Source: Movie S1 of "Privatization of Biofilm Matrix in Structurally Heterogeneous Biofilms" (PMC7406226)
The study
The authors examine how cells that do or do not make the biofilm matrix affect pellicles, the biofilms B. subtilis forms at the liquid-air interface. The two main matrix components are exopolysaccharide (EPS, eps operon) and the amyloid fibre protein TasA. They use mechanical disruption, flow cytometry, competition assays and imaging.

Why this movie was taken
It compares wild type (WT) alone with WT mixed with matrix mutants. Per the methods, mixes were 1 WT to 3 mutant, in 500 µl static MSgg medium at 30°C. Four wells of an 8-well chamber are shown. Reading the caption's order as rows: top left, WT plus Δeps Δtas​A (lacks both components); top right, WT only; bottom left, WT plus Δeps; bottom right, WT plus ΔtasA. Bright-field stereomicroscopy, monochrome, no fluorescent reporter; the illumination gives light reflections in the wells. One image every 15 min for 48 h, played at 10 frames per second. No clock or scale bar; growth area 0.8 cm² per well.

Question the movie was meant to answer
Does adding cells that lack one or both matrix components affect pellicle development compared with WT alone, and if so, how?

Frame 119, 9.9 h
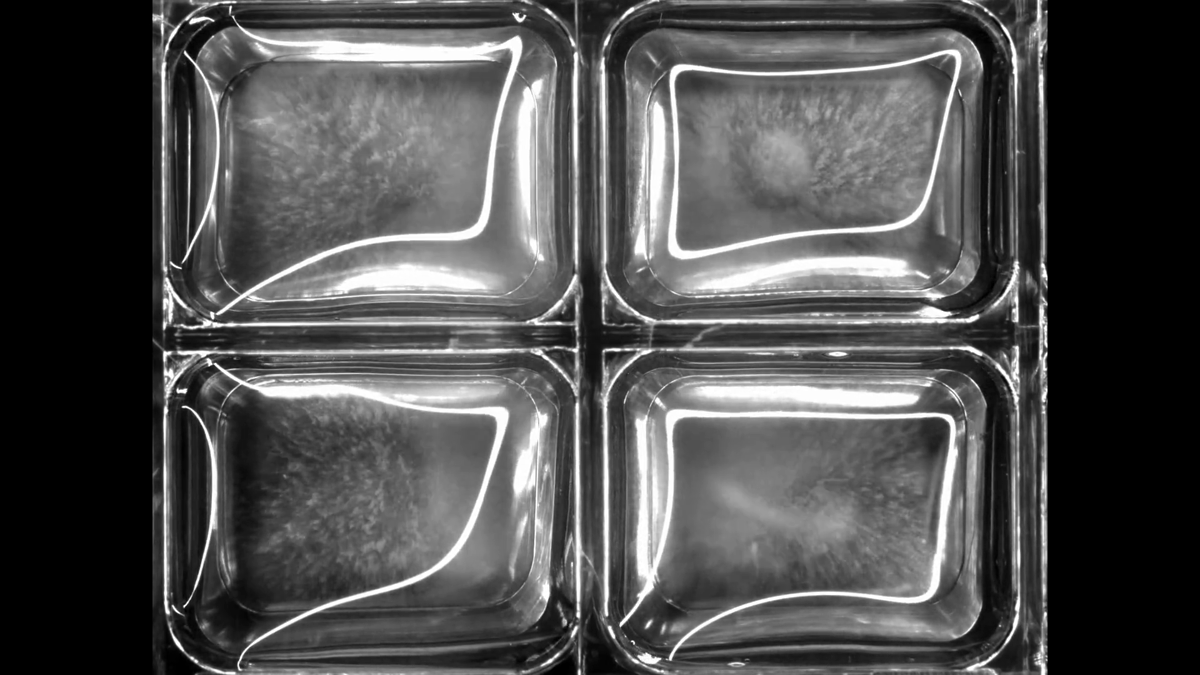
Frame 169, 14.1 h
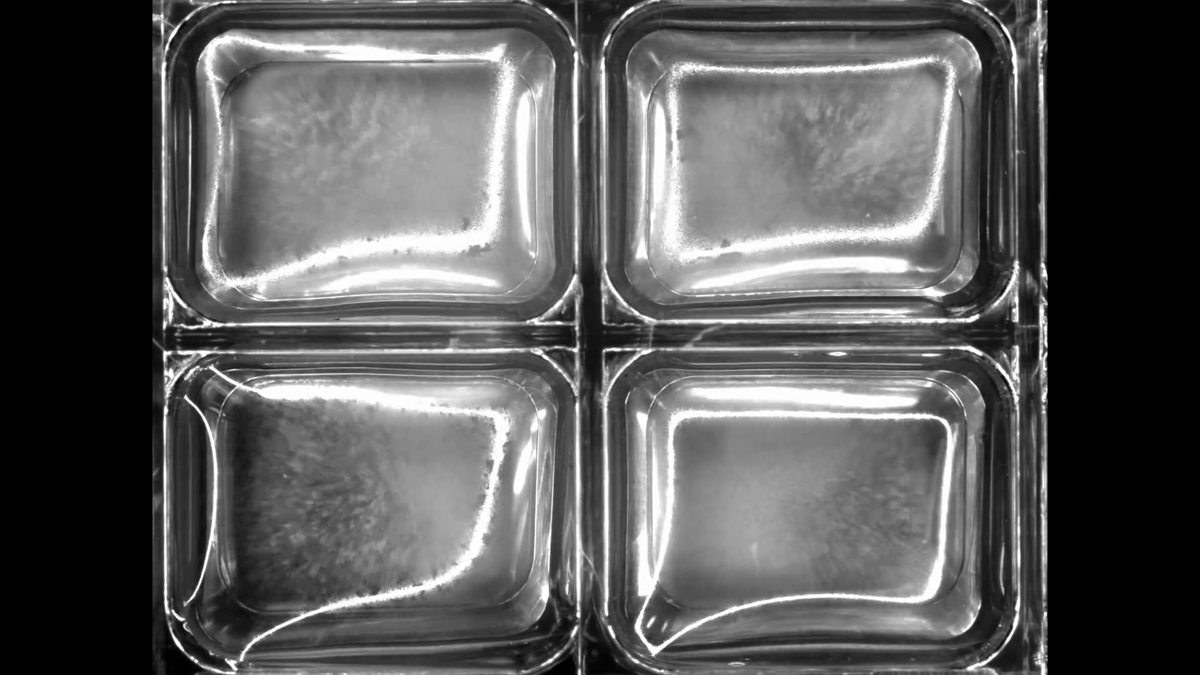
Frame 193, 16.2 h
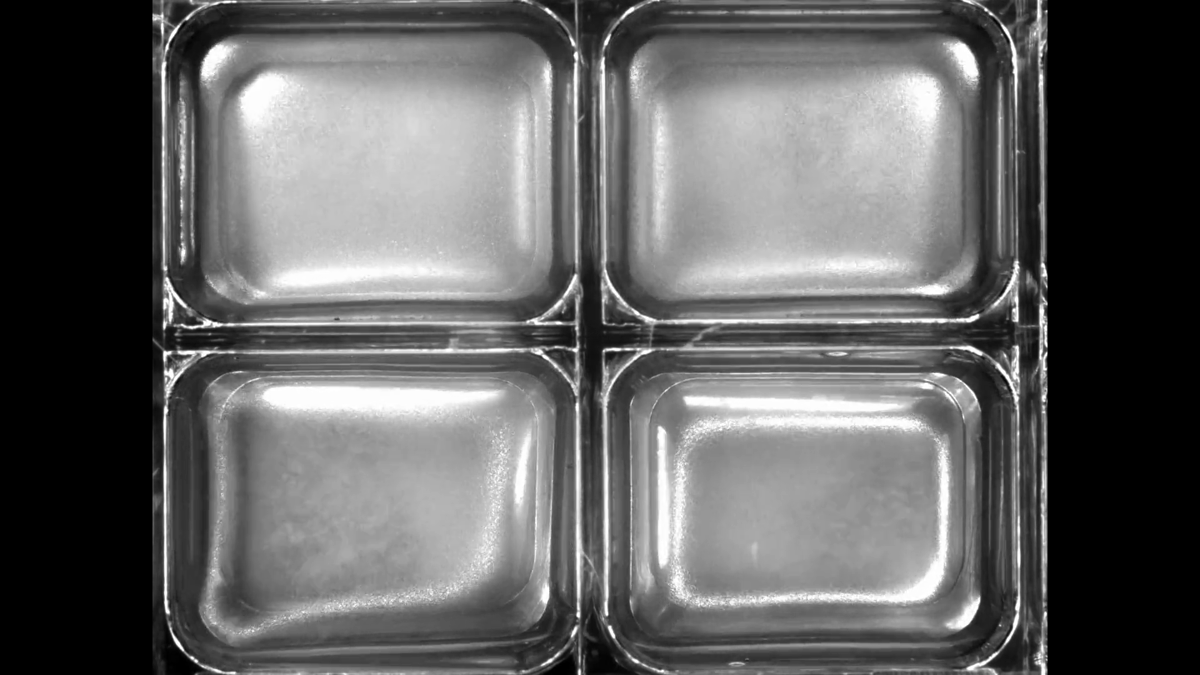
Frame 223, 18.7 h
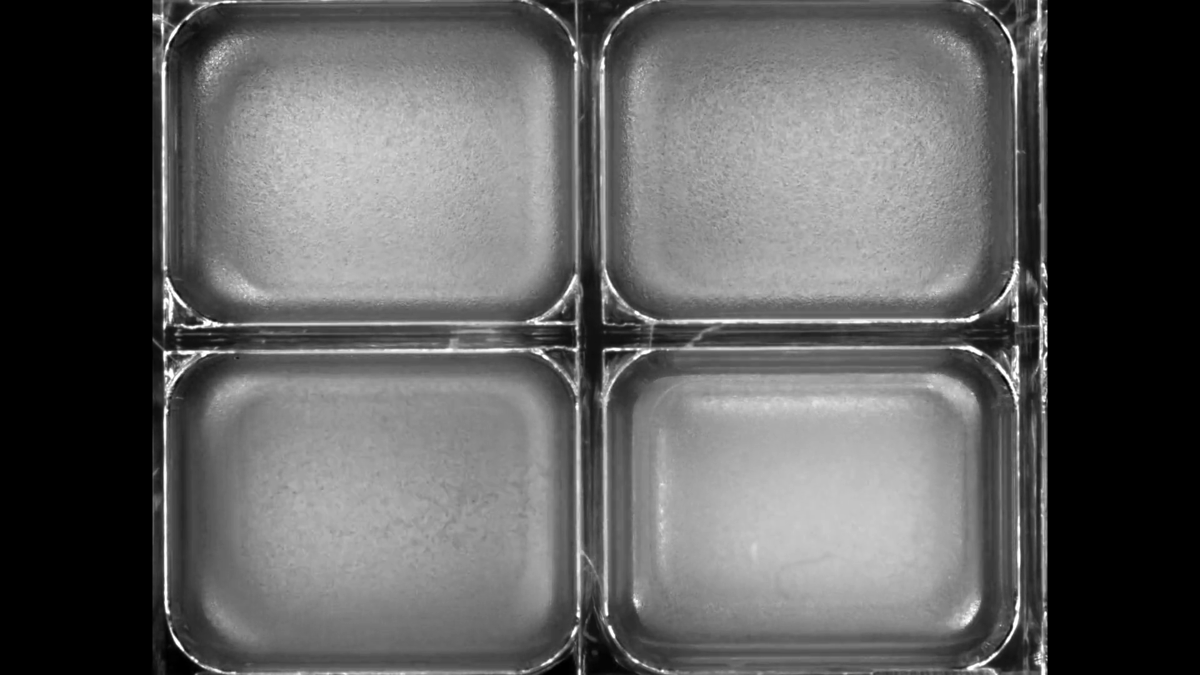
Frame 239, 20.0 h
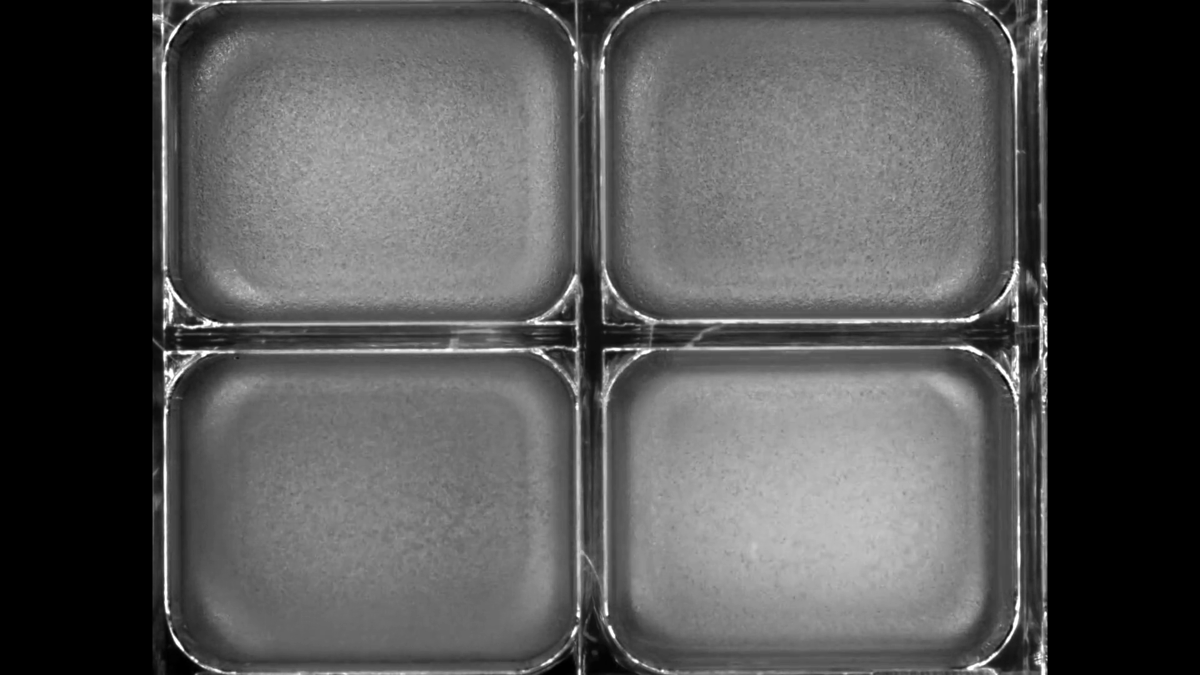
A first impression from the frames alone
The mix that clouds its medium first covers its surface last. Seen: a shifting cloud appears in WT plus ΔtasA by about 6.3 h, before the other wells, yet its meniscus stays smooth longest and it is matte only at about 19.6-20 h. Slow early growth is therefore an unlikely explanation for the late pellicle. Inference: the cells multiply or stay suspended but fail to settle at the interface. Known: EpsE, encoded in the eps operon, acts as a flagellar clutch, so EPS-competent ΔtasA cells can lose motility while cells lacking the whole operon may keep swimming to the surface; this would put the eps-deleted mixes ahead of ΔtasA, as seen. Alternatives are poor adhesion between clusters without TasA, physiological stress in ΔtasA cells, or a convection pattern peculiar to this well.

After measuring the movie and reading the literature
Late biofilm confirmed; early clouding is patchiness
In the single well where wild-type bacteria share space with cells lacking the TasA fibre, the floating skin forms about two hours late, as the authors reported; its liquid becomes patchy and swirling first, but does not brighten overall sooner than the other three wells.

Limits first: there is one well per mix, no second movie, and no replicate, position swap, cell count or motility mutant, so no mechanism can be tested here.

When B. subtilis grows unstirred, cells multiply in the liquid and then assemble a skin at the surface. The first reader proposed that the WT+ΔtasA well clouds first yet covers last, so its cells multiply but fail to settle.

The late cover is right in 1 of 1 well. Surface grain emerges at 17.5-17.75 h in the other three and 19.5 h here; the brightness peak is 1.5-2 h late. Glare area gives only a 0.25 h lag behind the double-mutant mix. This is the authors' own result: Fig S4 boxes onset at 13 h against 11 h, from these very wells, and the text says so.

The early cloud is real as patchiness. A moving streak appears between frames 74 and 77. The ΔtasA well is first in 10 of 12 unevenness criteria, by 0.25-0.75 h over WT at low to middle thresholds and 1.5-1.9 h at strong ones. Its picture also changes about four times more per interval at 5.75-6.75 h, although it was already the most changeable well at 1-3 h.

It is not earlier overall brightening. All four wells gain 10 grey levels at 6-6.25 h and 20 at 7.25-7.5 h, and parts of the ΔtasA well darken while others brighten. Against this reading, its floor contrast falls most and its raw mean gain is modestly highest by 10-12 h, a ranking that illumination correction changes. From 9 h, haze sits on the midline-facing side in 4 of 4 wells, and both eps-deleted mixes are left-hand wells, so genotype and position are tangled.

Surplus suspended cells are not supported. Fig 4B liquid counts at 12 h, read by eye, are lowest in the ΔtasA mix, though from 1:1 mixes with CFU that undercount clumps. The EpsE clutch is real but fits poorly: WT keeps epsE and is not late, and the ΔtasA liquid is the most mobile.

One piece survives: nothing in the optics suggests delayed early growth in this well, though the low CFU leaves slow growth open. The nearest paper opened, PMC5884953, shows swirling before WT pellicles, poor clustering of tasA mutants, and late pellicles with unchanged counts after clusters are broken. Poor cohesion is my preferred but untested cause. What is left as new is one unreplicated well with early, strong patterning.

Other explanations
(a) ΔtasA mix multiplies more but stays suspended. Against: equal mean brightening to 7.5 h in 4 of 4 wells; Fig 4B liquid counts at 12 h (n = 3 in the paper), read by eye, about 1.4e7 CFU/ml total for WT+ΔtasA against about 2.7e7 WT, 3.8e7 WT+Δeps, 2.5-3e7 WT+double: lowest of four. Caveats: 1:1 mixes, another set-up, CFU undercounts clumps. For: lower floor contrast and higher raw mean gain at 10-12 h. 15%.

(b) EpsE clutch stops ΔtasA cells swimming up while eps-deleted cells swim. The clutch itself is established (PMC3000366). Against: the most mobile liquid is the ΔtasA well; WT keeps epsE and is not late; the eps-deleted mixes are not ahead of WT by surface grain (17.5 and 17.75 against 17.5 h). Untested: no epsE or motility mutant. 7%.

(c) Well position, geometry or stirring. Both eps-deleted mixes are in the left column, both eps-containing wells in the right, so the order is confounded with column; midline-facing haze in 4 of 4; ΔtasA well most changeable already at 1-3 h. Against: WT shares its column yet lags. For cloud timing 45%; for late cover 10%, as Fig 4B separately shows slow ΔtasA pellicles.

(d) ΔtasA stress slowing growth. Similar growth in shaken MSgg, extra death in colonies (PMC7171179); low 12 h CFU leaves it open. 10%.

(e) Altered surfactin or surface tension; its loss delays pellicles in 9 of 12 isolates (PMC11754971). Not measured here. 5%.

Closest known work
Nearest: PMC5884953 (opened, passages): vortex-like motion precedes WT pellicles; tasA and eps mutants have reduced clusters, tasA re-aggregates poorly; breaking clusters delays pellicles without changing viable counts. Differs: monocultures, 23 °C, no ΔtasA/WT mix in the passages read.
PMC6499031 (opened, passages): moving streaks, perhaps bioconvection, and dense liquid under developing WT pellicles; motility/chemotaxis mutants lack the top plumes. Differs: side view, monocultures.
PMC7406226 (source, opened): the same delay in the same wells; cloud not discussed in what I read.
PMC3000366 (opened, passages): EpsE clutch and EPS synthesis in pellicles; sinR background.
PMC7171179 (opened, passages): ΔtasA stress in colonies, similar growth in shaken MSgg.
PMC11754971 (opened, passages): surfactin loss delays pellicles.
Kobayashi 2007 (PMC1913431) and Hölscher 2015 (PMC4804472): not in the open collection, not read.
Left as new: only that one WT+ΔtasA well showed earlier and stronger liquid patterning than three other wells; unreplicated.

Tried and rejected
My first version put the ΔtasA lead in patterning over WT at only 15-30 min; equal-window, normalised tests show 1.5-1.9 h at strong thresholds, so that was withdrawn. Brightest-patch and floor-contrast readings seem to support early clouding but mix amount with patchiness. Late differences in mean gain were not used as density, because illumination normalisation changes the ranking. Brightness doubling times (1.0-1.3 h) were not used: grey level is uncalibrated. Glare area depends on meniscus shape and gave a much smaller lag, so surface grain was preferred, but the glare result is reported. Repeated frames were removed by taking every third. The first script ran out of memory.

